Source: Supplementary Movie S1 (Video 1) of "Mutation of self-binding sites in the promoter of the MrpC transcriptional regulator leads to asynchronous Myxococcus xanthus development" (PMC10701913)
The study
The bacterium Myxococcus xanthus enters a multicellular developmental program when starved. The authors ask what the binding of the transcription regulator MrpC to its own promoter contributes to this program, by comparing strains that express mrpC from a wild-type or a mutated promoter.

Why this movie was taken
It should show the parent (reference) strain, a ΔmrpC mutant of strain DZ2 carrying mrpC under its wild-type promoter at the attB site (P_WT-mrpC). Cells were grown as a layer on the bottom of a 96-well plate, then growth medium was replaced with starvation buffer (submerged culture, 32°C). The centre of the well was imaged in a plate reader every 30 min; there is no fluorescent marker. Single panel, greyscale. Printed clock 0.0 to 72.0 h after starvation; scale bar 250 µm. Small shifts of the whole image can come from the plate reader camera.

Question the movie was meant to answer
How does the cell population of this reference strain organise itself over 72 h of starvation, and how do any structures that form behave over time?

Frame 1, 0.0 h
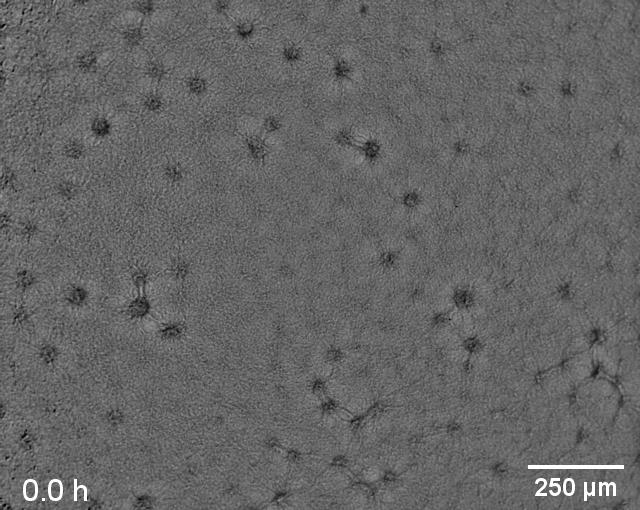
Millions of rod-shaped *Myxococcus xanthus* cells cover the bottom of the well, gliding on the surface and adhering to one another through type IV pili and exopolysaccharide matrix. In earlier work, starvation triggers the (p)ppGpp stringent response, which leads to build-up of MrpC. MrpC, together with FruA and cell-contact-dependent C-signalling, is needed for cells to gather into mounds, where many become spores; other cells lyse or stay outside as peripheral rods. MrpC also binds its own promoter, where it has been reported to limit its own expression by outcompeting the activator MrpB (PMC8844925). This strain keeps that promoter intact, so it sets the normal timing and behaviour against which a mutated promoter can be judged.

At the start of starvation the population is mostly a continuous, even layer, but it already holds dozens of scattered clumps, roughly 40–50 µm across, dark because cells are locally denser or thicker. Fine radial fringes suggest cells or matrix aligned toward each clump, and strands join some neighbours, possibly cohesive cables of cells and matrix. Developmental mounds normally need many hours, so these clumps probably formed by adhesion during growth in the well. Whether they disperse or seed later aggregates cannot be told yet.

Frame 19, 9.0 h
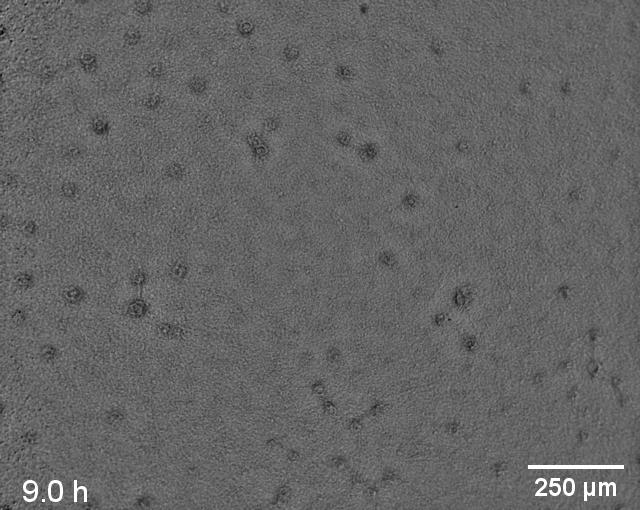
The starved cells have not begun building new mounds in these nine hours; instead, the clumps inherited from growth are loosening. A brief change comes first: between about 0.5 and 2 h the layer between clumps breaks into many faint, closely spaced patches, which smooth out again by about 3 h. Cells may bunch for a short time as they adjust to the new buffer, although settling of temperature or focus could contribute; other wells of this study show similar early patches.

Nearly all clumps keep their positions, but they lose their radial fringes over roughly the first 3 h and fade gradually afterwards. Most of the strands joining neighbours thin or vanish, although one pair is still linked at 9 h. This supports the view that the clumps predate development, since growing mounds would draw in cells and darken. Cells at the clump edges are probably gliding back into the layer, or the matrix cables are losing tension. Many clumps now look ring-like with a paler centre, which could mean flattening, though a small focus change could add to this.

The quiet layer does not mean inactive cells. In other work, starved cells spend these hours building up MrpC, and later FruA, before they aggregate; this unlabelled movie cannot show that. The remaining clumps could still seed mounds.

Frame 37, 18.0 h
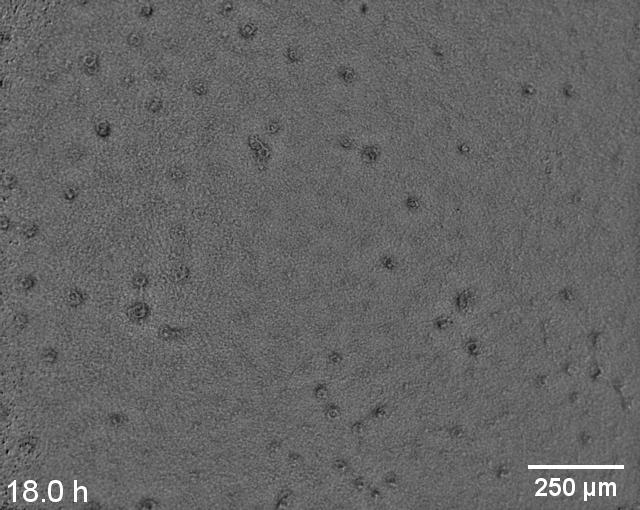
The starved cells still have not aggregated at 18 h, and the layer between clumps stays even, with no streams or convincing new mounds. Most inherited clumps have kept their positions, so their earlier loosening has largely stalled rather than ending in complete dispersal. A few now look smaller and more sharply outlined, while others have faded further. This mixed outcome argues against a coordinated move into mounds. More likely, adhesive matrix holds a core of cells together while loosely attached cells leave, although slight focus differences could sharpen some outlines. The linked pair still has a faint bridge, which suggests a durable cable of matrix and cells.

Such a delay is expected: in other submerged-culture work with DZ2, mounds usually appear around a day into starvation. MrpC, and then FruA, are probably still building towards the levels needed for aggregation, but that cannot be seen here. Nor can it yet be told whether the remaining clumps will seed mounds.

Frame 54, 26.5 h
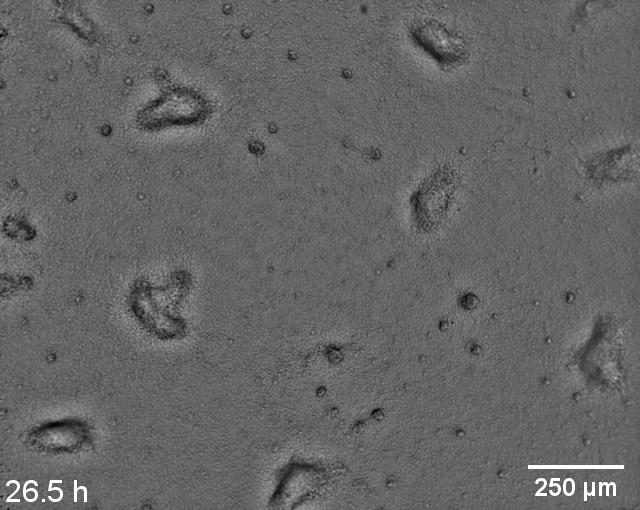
The starved cells have now switched into aggregation, and the start is abrupt. Clumps darken slightly from about 20 h, but the layer stays almost unchanged until about 22 h; granular patches appear by 22.5–23 h and thicken, and by 26.5 h roughly ten irregular mounds, many 100–200 µm long, stand in the field.

This answers the seeding question: inherited clumps can seed mounds but are not required. The linked pair and two neighbours fuse into one C-shaped aggregate as cells fill the space between them, whereas other mounds arise in the layer between or beside clumps. Many clumps stay small and compact, so a local dense core alone is not enough. The surrounding layer becomes smoother, consistent with cells leaving it for the mounds, though no streams are resolved; in cell-tracking work streams are not essential for a new aggregate (PMC12368150).

In other work MrpC and FruA are required for aggregation. Tracked cells make longer runs when heading toward an aggregate and slow down inside it, and the pathway behind this bias is not settled (PMC7363006). A regulatory threshold followed by such self-reinforcing recruitment would probably explain the sudden onset. The angular, elongated outlines suggest mounds still being assembled, not mature rounded fruiting bodies.

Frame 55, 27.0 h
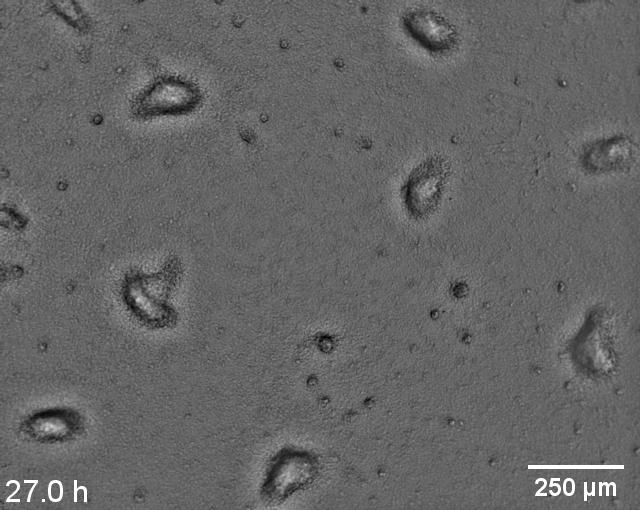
The cells are now compacting their new mounds, and half an hour is enough to see it. The mound at the lower edge and the one near the right edge change from ragged patches into bounded ovals, and another pulls in the small knob on its flank. Most mounds gain a brighter centre, probably because cells pile into a thicker dome that bends light like a lens. The C-shaped aggregate is consolidating unevenly: its main arm tightens around a bright core while the opposite arm turns diffuse, so cells there are probably loosening and moving toward the core.

Several small clumps fade, and one loses the wispy cells at its sides yet keeps a dense core. Their cells may be joining the layer or larger mounds, though lysis cannot be excluded. Known gliding speeds of a few µm per minute allow rearrangement over tens of µm in this time. Adhesion and trapping in crowded regions probably drive the rounding; spores cannot be identified here.

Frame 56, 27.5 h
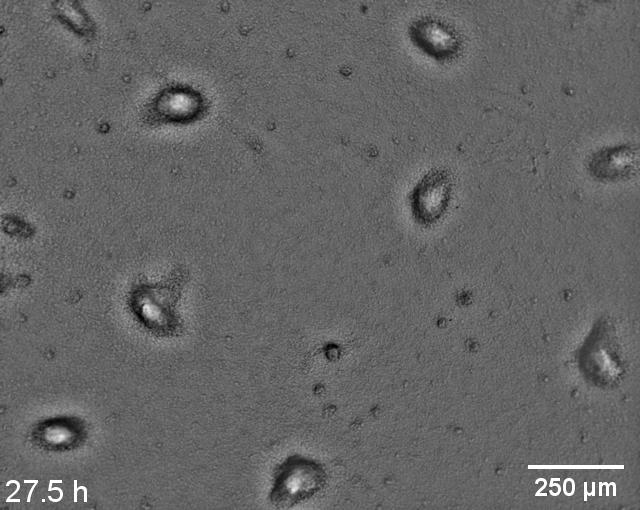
The mounds keep compacting, and cells draw in from their ragged ends toward a single core. The upper-left mound shows this best: its broad, wedge-like end shrinks to a faint tail while the main body rounds from roughly 180 µm to 145 µm long and its centre brightens. The C-shaped aggregate continues as before, with its weaker arm thinning to a haze of cells and the main arm gaining a compact bright core. Brighter, more concentrated centres in most mounds fit cells piling higher rather than simply spreading less, although height is not measured.

Position along a mound seems to matter. Cells at thin ends probably have fewer neighbours to hold them, so they leave or glide inward, while crowding and adhesion retain those in the core.

The small aggregate at the left edge and several inherited clumps instead become paler and fuzzier, suggesting that small groups lose cells while larger mounds consolidate. Transfer between them is not visible, and the mounds themselves stay in place apart from a shared image shift.

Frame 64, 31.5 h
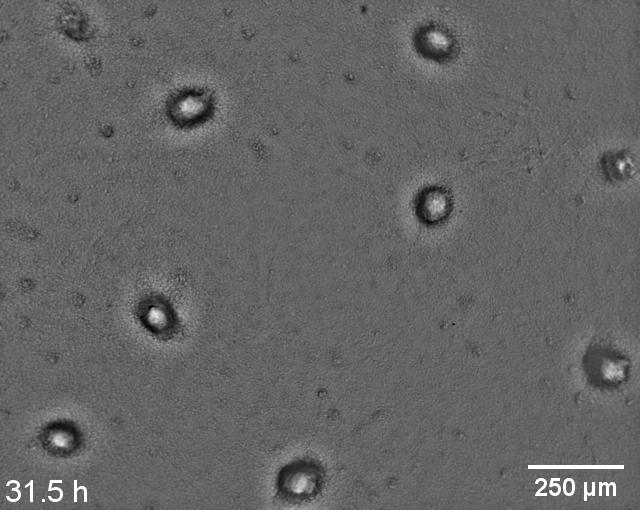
The cells are sorting their aggregates into survivors and losers. In the survivors they finish drawing in the ragged ends, mostly by about 29.5 h, and rounding then slows: the mound right of centre goes from roughly 155 µm long to an oval of about 120 by 105 µm. The upper-left mound also creeps, its tail end retracting by almost 50 µm while its opposite end advances by about 13 µm, so its centre moves some 27 µm. The C-shaped aggregate becomes one oval core, its weaker arm reduced to a faint granular patch. Adhesion and crowding probably favour this compact shape, though sporulation cannot be judged.

Smaller groups fail. The left-edge aggregate collapses between 28 and 29 h into a granular smear, which fits cells spreading back into the layer. The compact dark clump near the centre fades in place over the same hour, already paler at 28.5 h, and leaves only a faint trace, so dispersal is likelier than sudden detachment. The top-left aggregate first shortens and rounds, then loses its dense rim by 31–31.5 h, showing that compaction does not guarantee survival. Small mounds probably retain too few cells to offset departures; larger neighbours may recapture them, but no transfer is visible.

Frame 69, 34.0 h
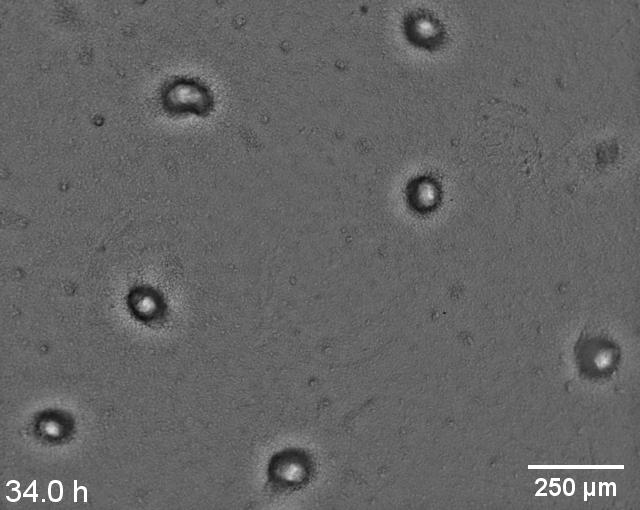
The cells are losing one more weak mound while seven larger ones persist, so the sorting is nearly complete in this field. The upper right-edge mound loses its bright core and dark rim over about 2.5 h, leaving a faint granular patch in place. The top-left aggregate, already failing, is now barely detectable. Both fade where they stand, which fits cells gliding back into the layer; lysis cannot be excluded, and no new mounds replace them.

The survivors are stable but still plastic. The descendant of the C-shaped aggregate rounds further, and the lower right-edge mound gathers a tighter bright core inside its broad body. The upper-left mound goes the other way: its underside flattens, then from about 33 h indents, making it kidney-shaped and slightly longer. So rounding is reversible even in a large mound. Its cells are probably still motile and adhesion is rearranging, or cells are leaving locally; a fully sporulated, immobile mound would be unlikely to do this.

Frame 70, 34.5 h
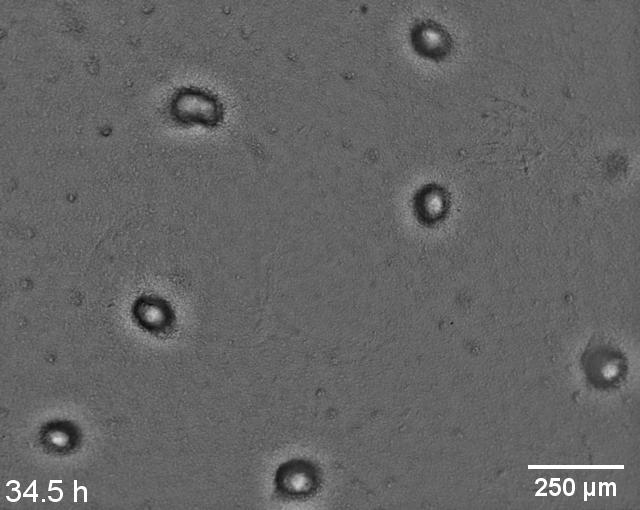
The cells hold the same seven mounds through this half hour, with none forming or failing. The whole field shifts by about 30 µm, small clumps included, so this is a camera offset rather than mound migration.

Within the mounds, cells are still making small rearrangements. The upper-left mound stays kidney-shaped and its bright centre spreads into two lobes, so the indentation persists. Cells are probably redistributing from one dome towards two, but the mound has not split. The lower right-edge mound loses more of its wispy upper fringe, probably as those cells join the body or return to the layer. Slightly softer centres in two other mounds could reflect a flatter dome or focus.

The failed upper right-edge mound is a paler patch in place, consistent with continued dispersal. Overall, the population has moved from rapid sorting to slow remodelling; spore formation remains invisible here.

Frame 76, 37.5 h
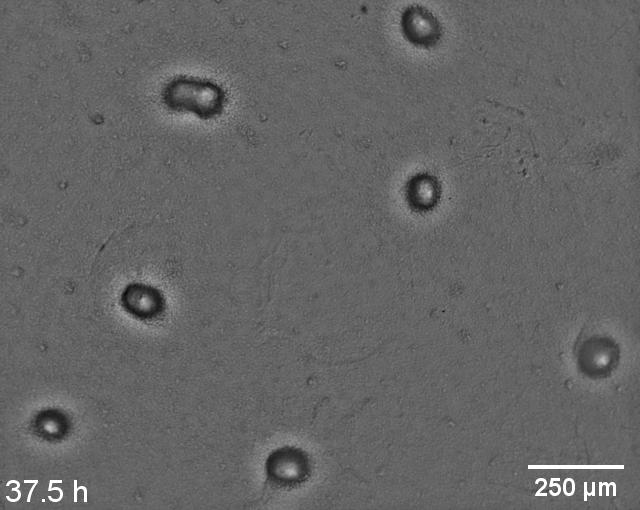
The population keeps the same seven mounds, but its cells are still moving and reshaping one of them. The upper-left mound pushes its right-facing end forward by about 30 µm while its opposite end follows by about 20 µm. The whole mound therefore advances about 22 µm relative to the others and lengthens from roughly 157 to 172 µm, mainly in the first 1.5 h. By about 36 h its brightest part lies in the leading lobe. Its footprint grows by nearly a tenth, the indentation stays and the mound does not split. Cells are probably gliding toward one end and drawing the mound with them; whether it gains cells or only spreads cannot be judged.

Most other mounds do the opposite. Their outlines shrink by a few to 13 per cent and their bright centres begin to dim, so compaction continues while the domes change. The lower right-edge mound becomes rounder as its upper fringe thins to a fine rim.

The failed upper right-edge mound becomes a fainter, more spread patch, consistent with continued dispersal. The mounds' common displacement at 37.5 h is a camera offset. A faint arc beside the left-central mound stays put through it, so the arc is not a file of cells; a small dot of the cell layer merely comes to lie over it.

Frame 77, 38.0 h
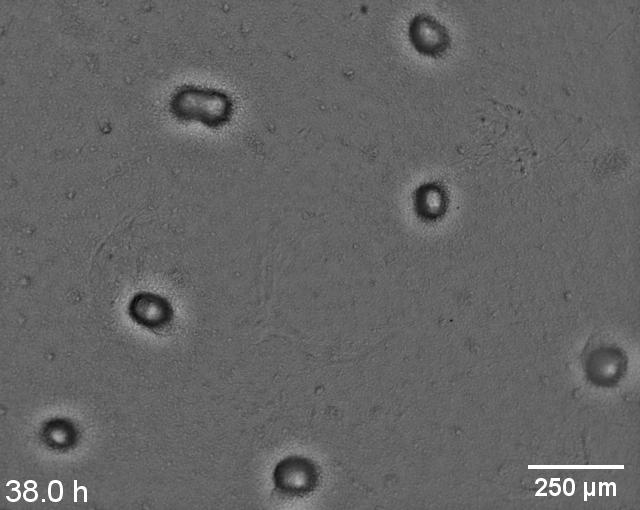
The cells hold the same seven mounds in place, with none forming, failing or splitting. The mounds and small clumps shift together by about 30 µm, which is again a camera offset.

Inside the mounds, changes are small. The upper-left mound keeps its length of about 170 µm and its indentation, but brightness is now shared more evenly between its two lobes. Its cells may still be shuttling between two domes, or slight focus differences may alter the lensing. The centres of most mounds lose a little more brightness, continuing their slow dimming. The left-central mound keeps a faint granular patch beside it, where its weaker arm had failed; this travels with the mound, consistent with loosely held cells or matrix around a firm core. This slow pace fits a population whose sorting is over, perhaps with more cells trapped or sporulating, which cannot be seen here.

The faint arc beside that mound again does not follow the shift, whereas the small dot that lay on it does, so the arc is a feature of the light path and the dot part of the cell layer.

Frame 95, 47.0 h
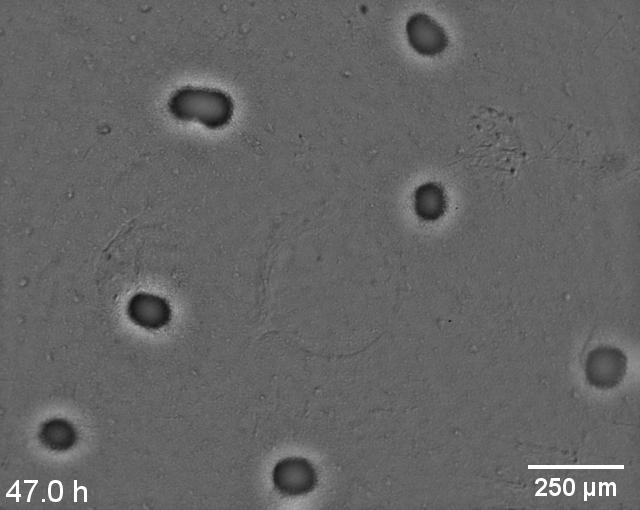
The cells have nearly stopped reshaping their mounds and are now changing the mound interiors, probably the turn from assembly to maturation. All seven mounds keep their places, and the indented upper-left one keeps its outline, so its two lobes now look locked together. The rounder mounds still tighten: the one right of centre loses about 13 per cent of its footprint and the lower-left one about 10 per cent, mostly by 44 h. Meanwhile every mound loses its bright centre and darkens. The dimming runs largely in step across the field, about half complete by 38.5–40.5 h in most mounds and finished by about 42.5–46 h.

In other work, rods in mature mounds become round, thick-coated spores around this stage; DZ2 in submerged culture had formed about a quarter of its final spore number by 48 h (PMC3236237). Densely packed spores and matrix would scatter light and hold the mound rigid, but a changing dome shape or focus drift could also dim the centres, and no spores are resolved.

Outside, the failed upper right-edge mound fades further. Fine strands and specks near it sharpen, as does the arc by the left-central mound. Another well of this study shows strands, specks and a ring at matching places in the field, so these report the light path, not peripheral cells or matrix.

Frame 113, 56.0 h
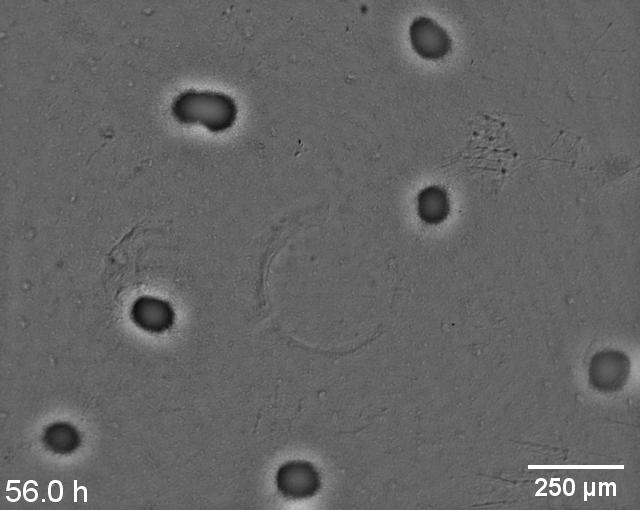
The cells now hold their mounds still. All seven keep their relative positions to within a few micrometres, and their outlines and dark centres, for nine hours; even the indented upper-left mound neither rounds nor splits. Dimming of the centres has therefore levelled off, which fits mature fruiting bodies in which spores and matrix lock the shape; sporulation itself remains unseen. The lower right-edge mound stays paler, perhaps because it is flatter or less densely packed.

The layer between the mounds builds nothing new. Strands and specks near the site of the failed upper right-edge mound, short threads near the lower right and a ring about 300 µm wide grow clearer, but the ring does not follow the mounds' small shifts. Another well of this study shows the ring and strands at matching places, so they belong to the light path. They should not be read as peripheral rods on slime trails, exposed matrix or a wrinkle in the cell layer. What the peripheral rods are doing is therefore not resolved here.

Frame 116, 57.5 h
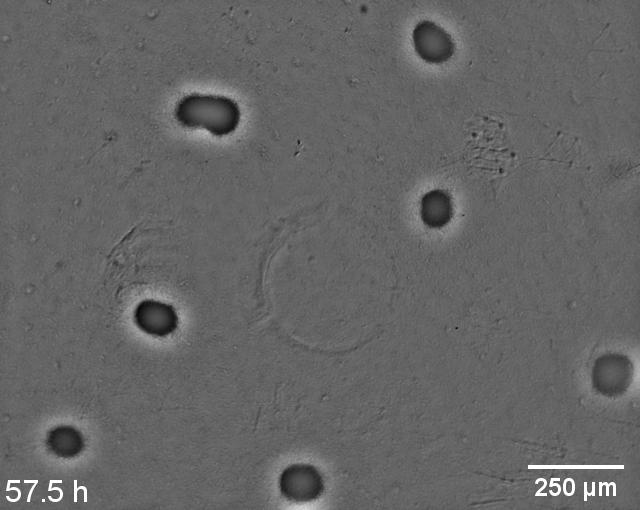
The cells hold their mounds in the same state through these 1.5 h. All seven keep their outlines and dark centres, and the upper-left one keeps its notch, with no sign of rounding or splitting. The mounds shift by about 10 µm one way and back past their start, but all together, so this is plate or camera offset rather than migration. A lack of internal remodelling over so long fits mounds stiffened by spores and matrix, though a dense core of quiet rods would look the same.

The shift also separates the cell layer from the light path. A lone dark speck and a small clump near the left-central mound move with the mounds, so they probably belong to the cell layer. The ring, the streaky arc, the upper-right strands, the lower-right threads and the angular cluster stay put, as expected of optical features rather than peripheral rods or exposed matrix.

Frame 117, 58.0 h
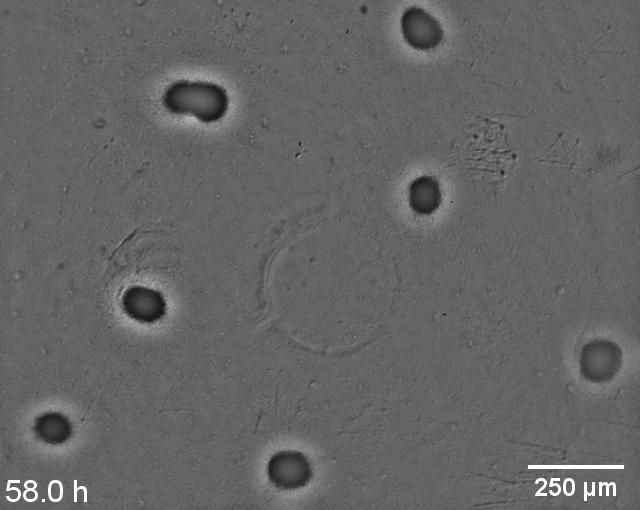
The cells keep their seven mounds unchanged: none forms, fails or splits, and the upper-left one keeps its length and notch. This adds to the evidence that the mounds are mechanically set, probably by matrix and spores, though neither is resolved.

All seven mounds shift together by about 45 µm with their spacing intact, too uniform for independent gliding. The lone dark speck, several small clumps and a faint patch at the right edge travel with them, so these belong to the same cell layer. That patch, in the place of the failed upper right-edge mound, is probably its real remnant: cells or matrix left behind after dispersal.

The ring, streaky arc, strands and angular cluster again stay put. Marks on the plate would move with it, and the ring and strands recur in another well, so these features lie in the optical path; a cell sheet sliding over a marked well bottom would not explain them.

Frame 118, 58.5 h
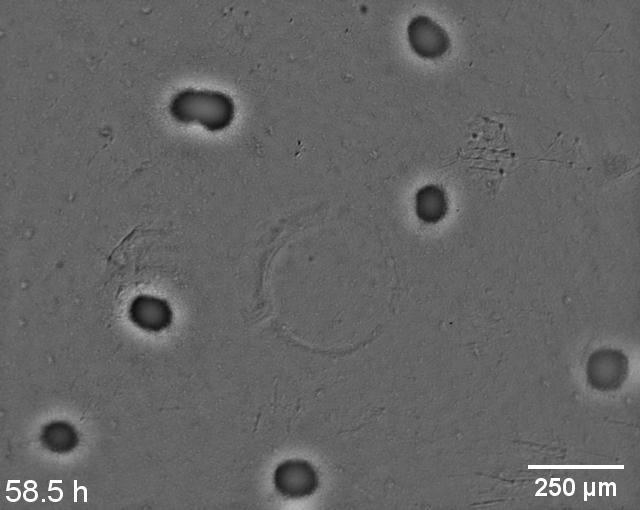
The cells hold their seven mounds unchanged for another half hour: none forms, fails or splits, and the upper-left mound keeps its notch and length of about 170 µm. All seven shift together by roughly 30 µm, partly reversing the previous common jump, so this is again an offset rather than gliding. Keeping even an indented outline fits fruiting bodies stiffened by matrix and probably spores, but inactive packed rods could do the same.

The lone speck, the small clump below the indented mound and the pale remnant of the failed upper right-edge mound travel with the mounds, which supports their belonging to the cell layer. The ring, streaky arc and strands stay put and are not cells.

Streaks hugging the left-central mound's flank also stay behind as it shifts, so they belong to that stationary pattern and are not cells held loosely by the mound.

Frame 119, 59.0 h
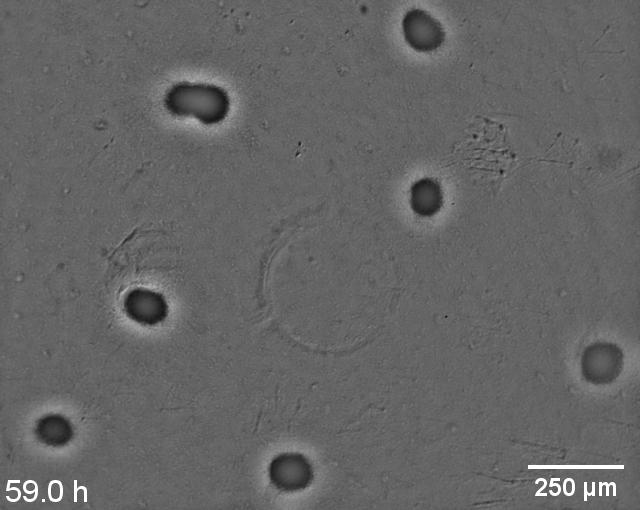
The cells keep all seven mounds unchanged for another half hour: none forms, fails, splits or changes its internal shading, and the upper-left mound keeps its notch and length of about 170 µm. All seven shift by about 20 µm with their spacing intact, again an offset rather than gliding. A persistent notch means that any remaining cell movement inside is too weak or too balanced to round the mound. Matrix and spores probably set the shape, although quiet packed rods remain possible.

The small clump below the indented mound travels with the mounds but leaves behind the thin streak that seemed to trail from it, so this is not a tail of cells. Likewise, the dark knot at the end of the streaky arc moves while the arc stays put: the knot is probably a small group of cells or debris in the layer, and the arc is not a cell trail.

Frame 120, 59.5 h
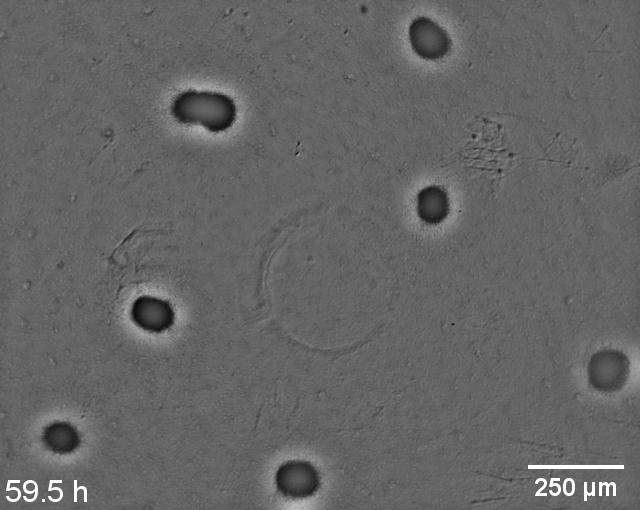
The cells keep their seven mounds unchanged through another half hour: none forms, fails, splits or visibly remodels. The upper-left mound keeps its notch, its length of about 170 µm and its dark rim. All seven shift together by about 25 µm with their spacing intact, so this is another offset rather than gliding. The stability fits mature fruiting bodies held by matrix and probably spores, but it adds little new evidence and cannot exclude quiet, tightly packed rods.

The small clump below the indented mound, the lone speck and the pale remnant of the failed upper right-edge mound again travel with the mounds, as expected for parts of one cell layer. The clump now lies back against the stationary streak, so their apparent joining is chance overlap, not a tail of cells regrowing. The left-central mound likewise moves away from streaks that had touched its flank, as expected if the streaks are optical and not cells.

